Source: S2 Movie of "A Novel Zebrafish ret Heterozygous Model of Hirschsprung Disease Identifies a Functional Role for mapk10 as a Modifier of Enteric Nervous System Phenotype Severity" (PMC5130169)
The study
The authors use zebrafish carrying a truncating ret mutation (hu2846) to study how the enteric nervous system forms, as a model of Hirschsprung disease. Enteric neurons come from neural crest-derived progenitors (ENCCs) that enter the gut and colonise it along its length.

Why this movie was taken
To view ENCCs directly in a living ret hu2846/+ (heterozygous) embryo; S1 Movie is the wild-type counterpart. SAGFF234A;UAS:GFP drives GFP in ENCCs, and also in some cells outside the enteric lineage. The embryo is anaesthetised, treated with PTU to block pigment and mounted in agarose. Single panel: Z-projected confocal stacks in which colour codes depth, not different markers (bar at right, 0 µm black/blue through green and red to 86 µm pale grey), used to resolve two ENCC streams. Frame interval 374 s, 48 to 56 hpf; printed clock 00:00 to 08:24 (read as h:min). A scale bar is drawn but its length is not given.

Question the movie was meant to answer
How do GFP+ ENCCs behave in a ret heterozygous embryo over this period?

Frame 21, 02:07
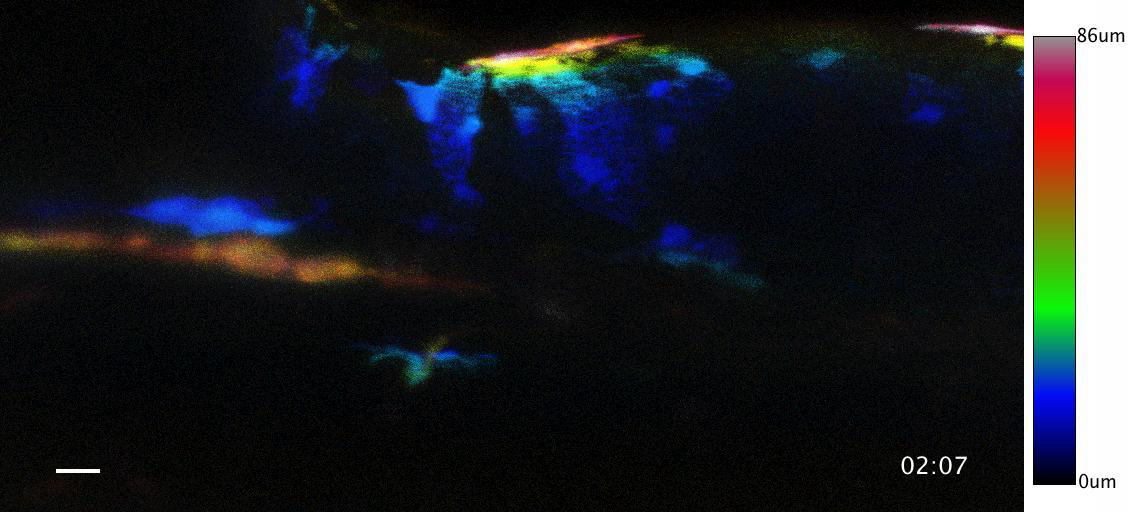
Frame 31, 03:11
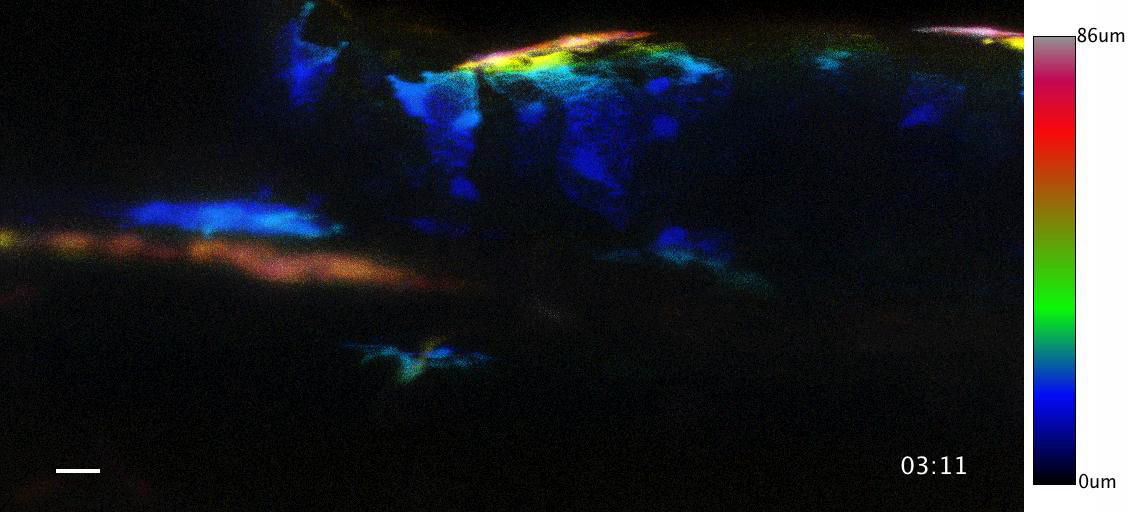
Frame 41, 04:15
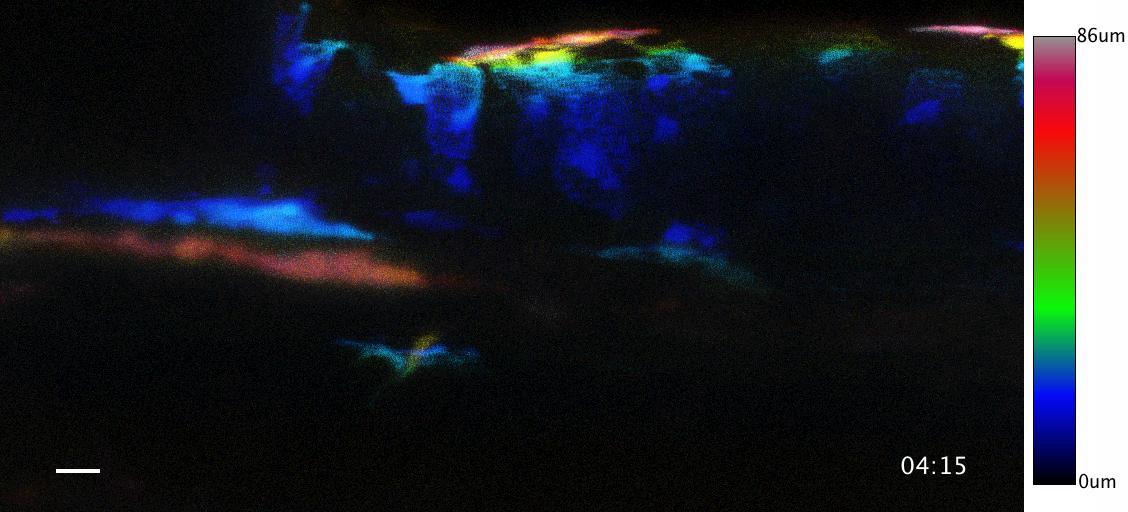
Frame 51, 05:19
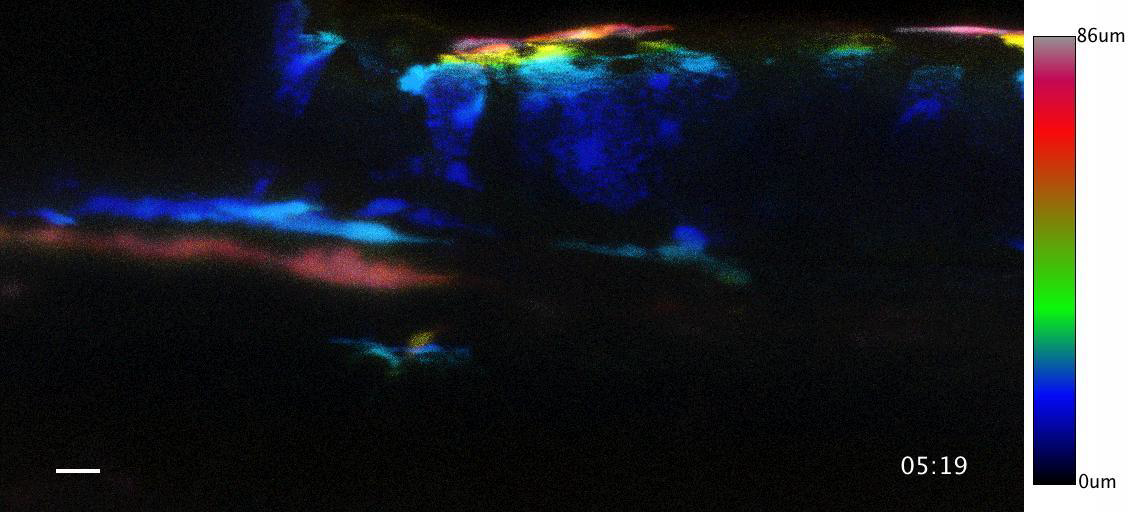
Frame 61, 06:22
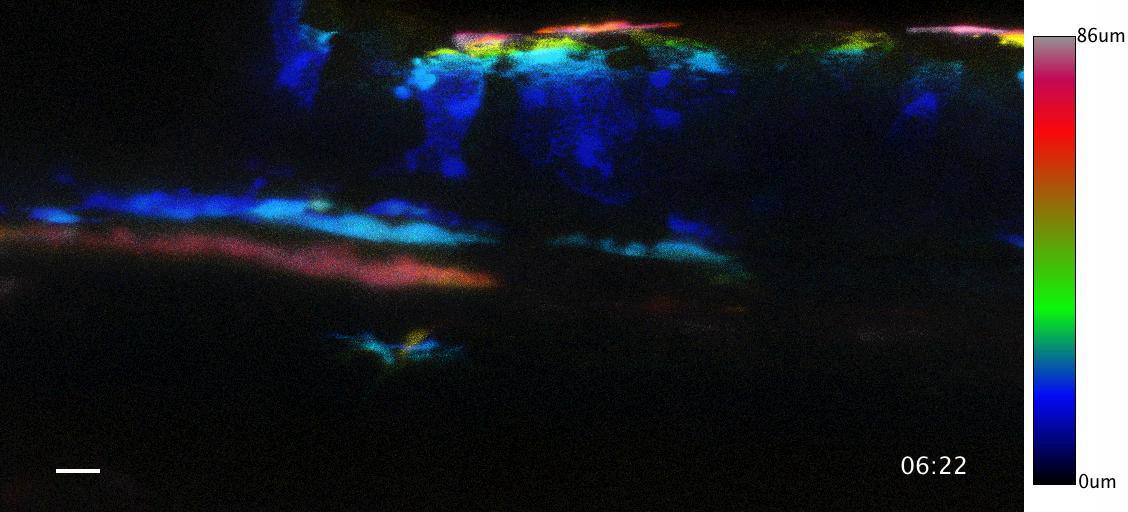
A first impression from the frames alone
A nearly stationary group ahead reaches rostrally toward the oncoming chain, and the two meet. The frames show a fine rostral process from about 01:35. The group is drawn into a beaded row by 06:22 and joined to the leader by a bright bridge by 08:24, while its main body does not advance. The process lies at the depth the shallower front later adopts, and the shallowest, roundest part of the patch stays dorsal and separate, so the patch probably holds at least two cells. A cell extending against the direction of colonisation suggests attraction between ENCCs, or an isolated ENCC waiting to be rejoined. Known work describes isolated ENCCs making little caudal progress until they rejoin others. It could instead be a non-enteric cell or nerve process lying on the route. The earlier summary reported a similar rostral part in the wild-type movie, so this is probably not a mutant effect.

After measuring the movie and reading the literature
Cells ahead stretch back toward the arriving stream
In one zebrafish embryo, a small glowing cell group on the gut route grows a thin arm backward and the advancing stream of nerve-cell progenitors later appears to join it; the normal embryo shows a shorter version, and since the authors call this group a non-enteric cell and no marker was used, its identity is open.

What could not be tested comes first: there is no enteric marker, membrane label or ablation, so the identity of the cells, true contact and the cause of the extension stay open.

Ahead of the shallower progenitor stream lies a dim GFP+ patch. From about frame 16 its deeper part sends a thin strand rostrally. The tip moves from x = 655 px to 556 by frame 46 and 538 by frame 69, while the caudal end drifts about 30 px. Subtracting the largest drift of any landmark, about 50 px, still leaves about 65 px. Brightening alone does not explain it, since an edge set relative to patch brightness also moves about 60 px. The strand beads, and at frames 74-75 the chain leader reaches it; bridge signal rises from 19 to 78 counts by frame 80. The observation is confirmed, with contact in projection somewhat before 08:24.

The wild-type movie repeats it weakly. A comparable group rounds up, then its rostral edge moves about 27 px in frames 28-33, against an earlier fluctuation of 19 px, and meets the chain at frames 34-38, while a round dorsal cell stays. On the deeper side 0 of 2 groups do this clearly. The count is 2 of 4 groups, from one embryo per genotype, and there is no support for a mutant effect.

Attraction is not supported. In the heterozygote most extension occurs with the chain about 150-350 px away and almost stops as it approaches; in wild type the shift comes at short range. Brightening of the patch is no sign of enteric identity, since unrelated tissue also doubles.

The source paper marks this very patch in Fig 2A as a GFP+ cell from outside the ENS lineage that remains in the same position. The body does stay; the strand does not, and I found no marker evidence for the label. S3 and S4 Figs do not settle it.

Mouse explants already show solitary enteric progenitors with little caudal progress, protrusions in many directions and adhesive meetings. If the strand is enteric, this is an in vivo zebrafish case of a known kind. I give that about 45%, a non-enteric cell on the route about 45%, and a neurite 10%.

The practical point is modest: the front was defined as the most distal GFP+ cell, so whether this patch is counted decides where the front lies in this embryo. Phox2bb or Sox10 labelling would settle it. Micrometre values are inferred.

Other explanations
1. Non-enteric GFP+ cell(s) on the route, elongating for their own reasons, about 45%. For: source caption; the reporter labels several other neural lineages and other tissue in view; the round part stays put; groups lie ahead on both sides in both embryos. Against: 'remains in the same position' is true of the body but not of the strand; no lineage evidence shown for this cell.
2. Neurite of an early neuron or other nerve process, about 10%. For: thin, beaded; some mouse ENCC neurites first point rostrally. Against: beads become as thick as cell bodies.
3. Drift, brightening or display artefact as the whole explanation of the extension, under 3% in the heterozygote; in wild type the 27 px shift is close to its 19 px earlier fluctuation, so rounding and re-spreading of the same cell could explain it.
4. Overlap in projection rather than real contact (independent of 1-3), about 25%.
5. Mutant-specific effect: not supported, n = 1 embryo per genotype.

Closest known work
Nearest: PMC4101823 (opened), mouse gut explants. Same: solitary ENCCs near the wavefront, slow and undirected (caudal advance 1.7 vs 12.4 um/h), protrusions in many directions, mainly adhesive meetings; opposed populations join; some neurites start rostrally. Left as new: an in vivo zebrafish example of a strand growing rostrally from a group ahead and being met by the chain, if it is enteric.
PMC4096386 (opened): commentary on that work.
PMC9779438 (opened): zebrafish ret:GFP, two streams at 60 hpf; passages read do not mention groups ahead.
PMC3272547 (not opened, abstract opening only): C3a co-attraction in non-enteric neural crest; not tested here.
PMC5130169: source paper, labels the patch non-ENS.

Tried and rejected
Fixed-band tip tracking gave a false late retraction because the tip rises out of the band; replaced by a 2D mask, which merges with the chain from f70. Some chain-tip measures mixed the streams, so ranges are given. Whole-field registration gave no single drift value; the star-shaped cell was first measured in a badly placed box and was redone. The statement in my first draft that the wild-type process appears only when the chain is near is narrowed: faint streaks lie ahead earlier and the measured shift is small. Brightening as a sign of enteric identity was rejected.

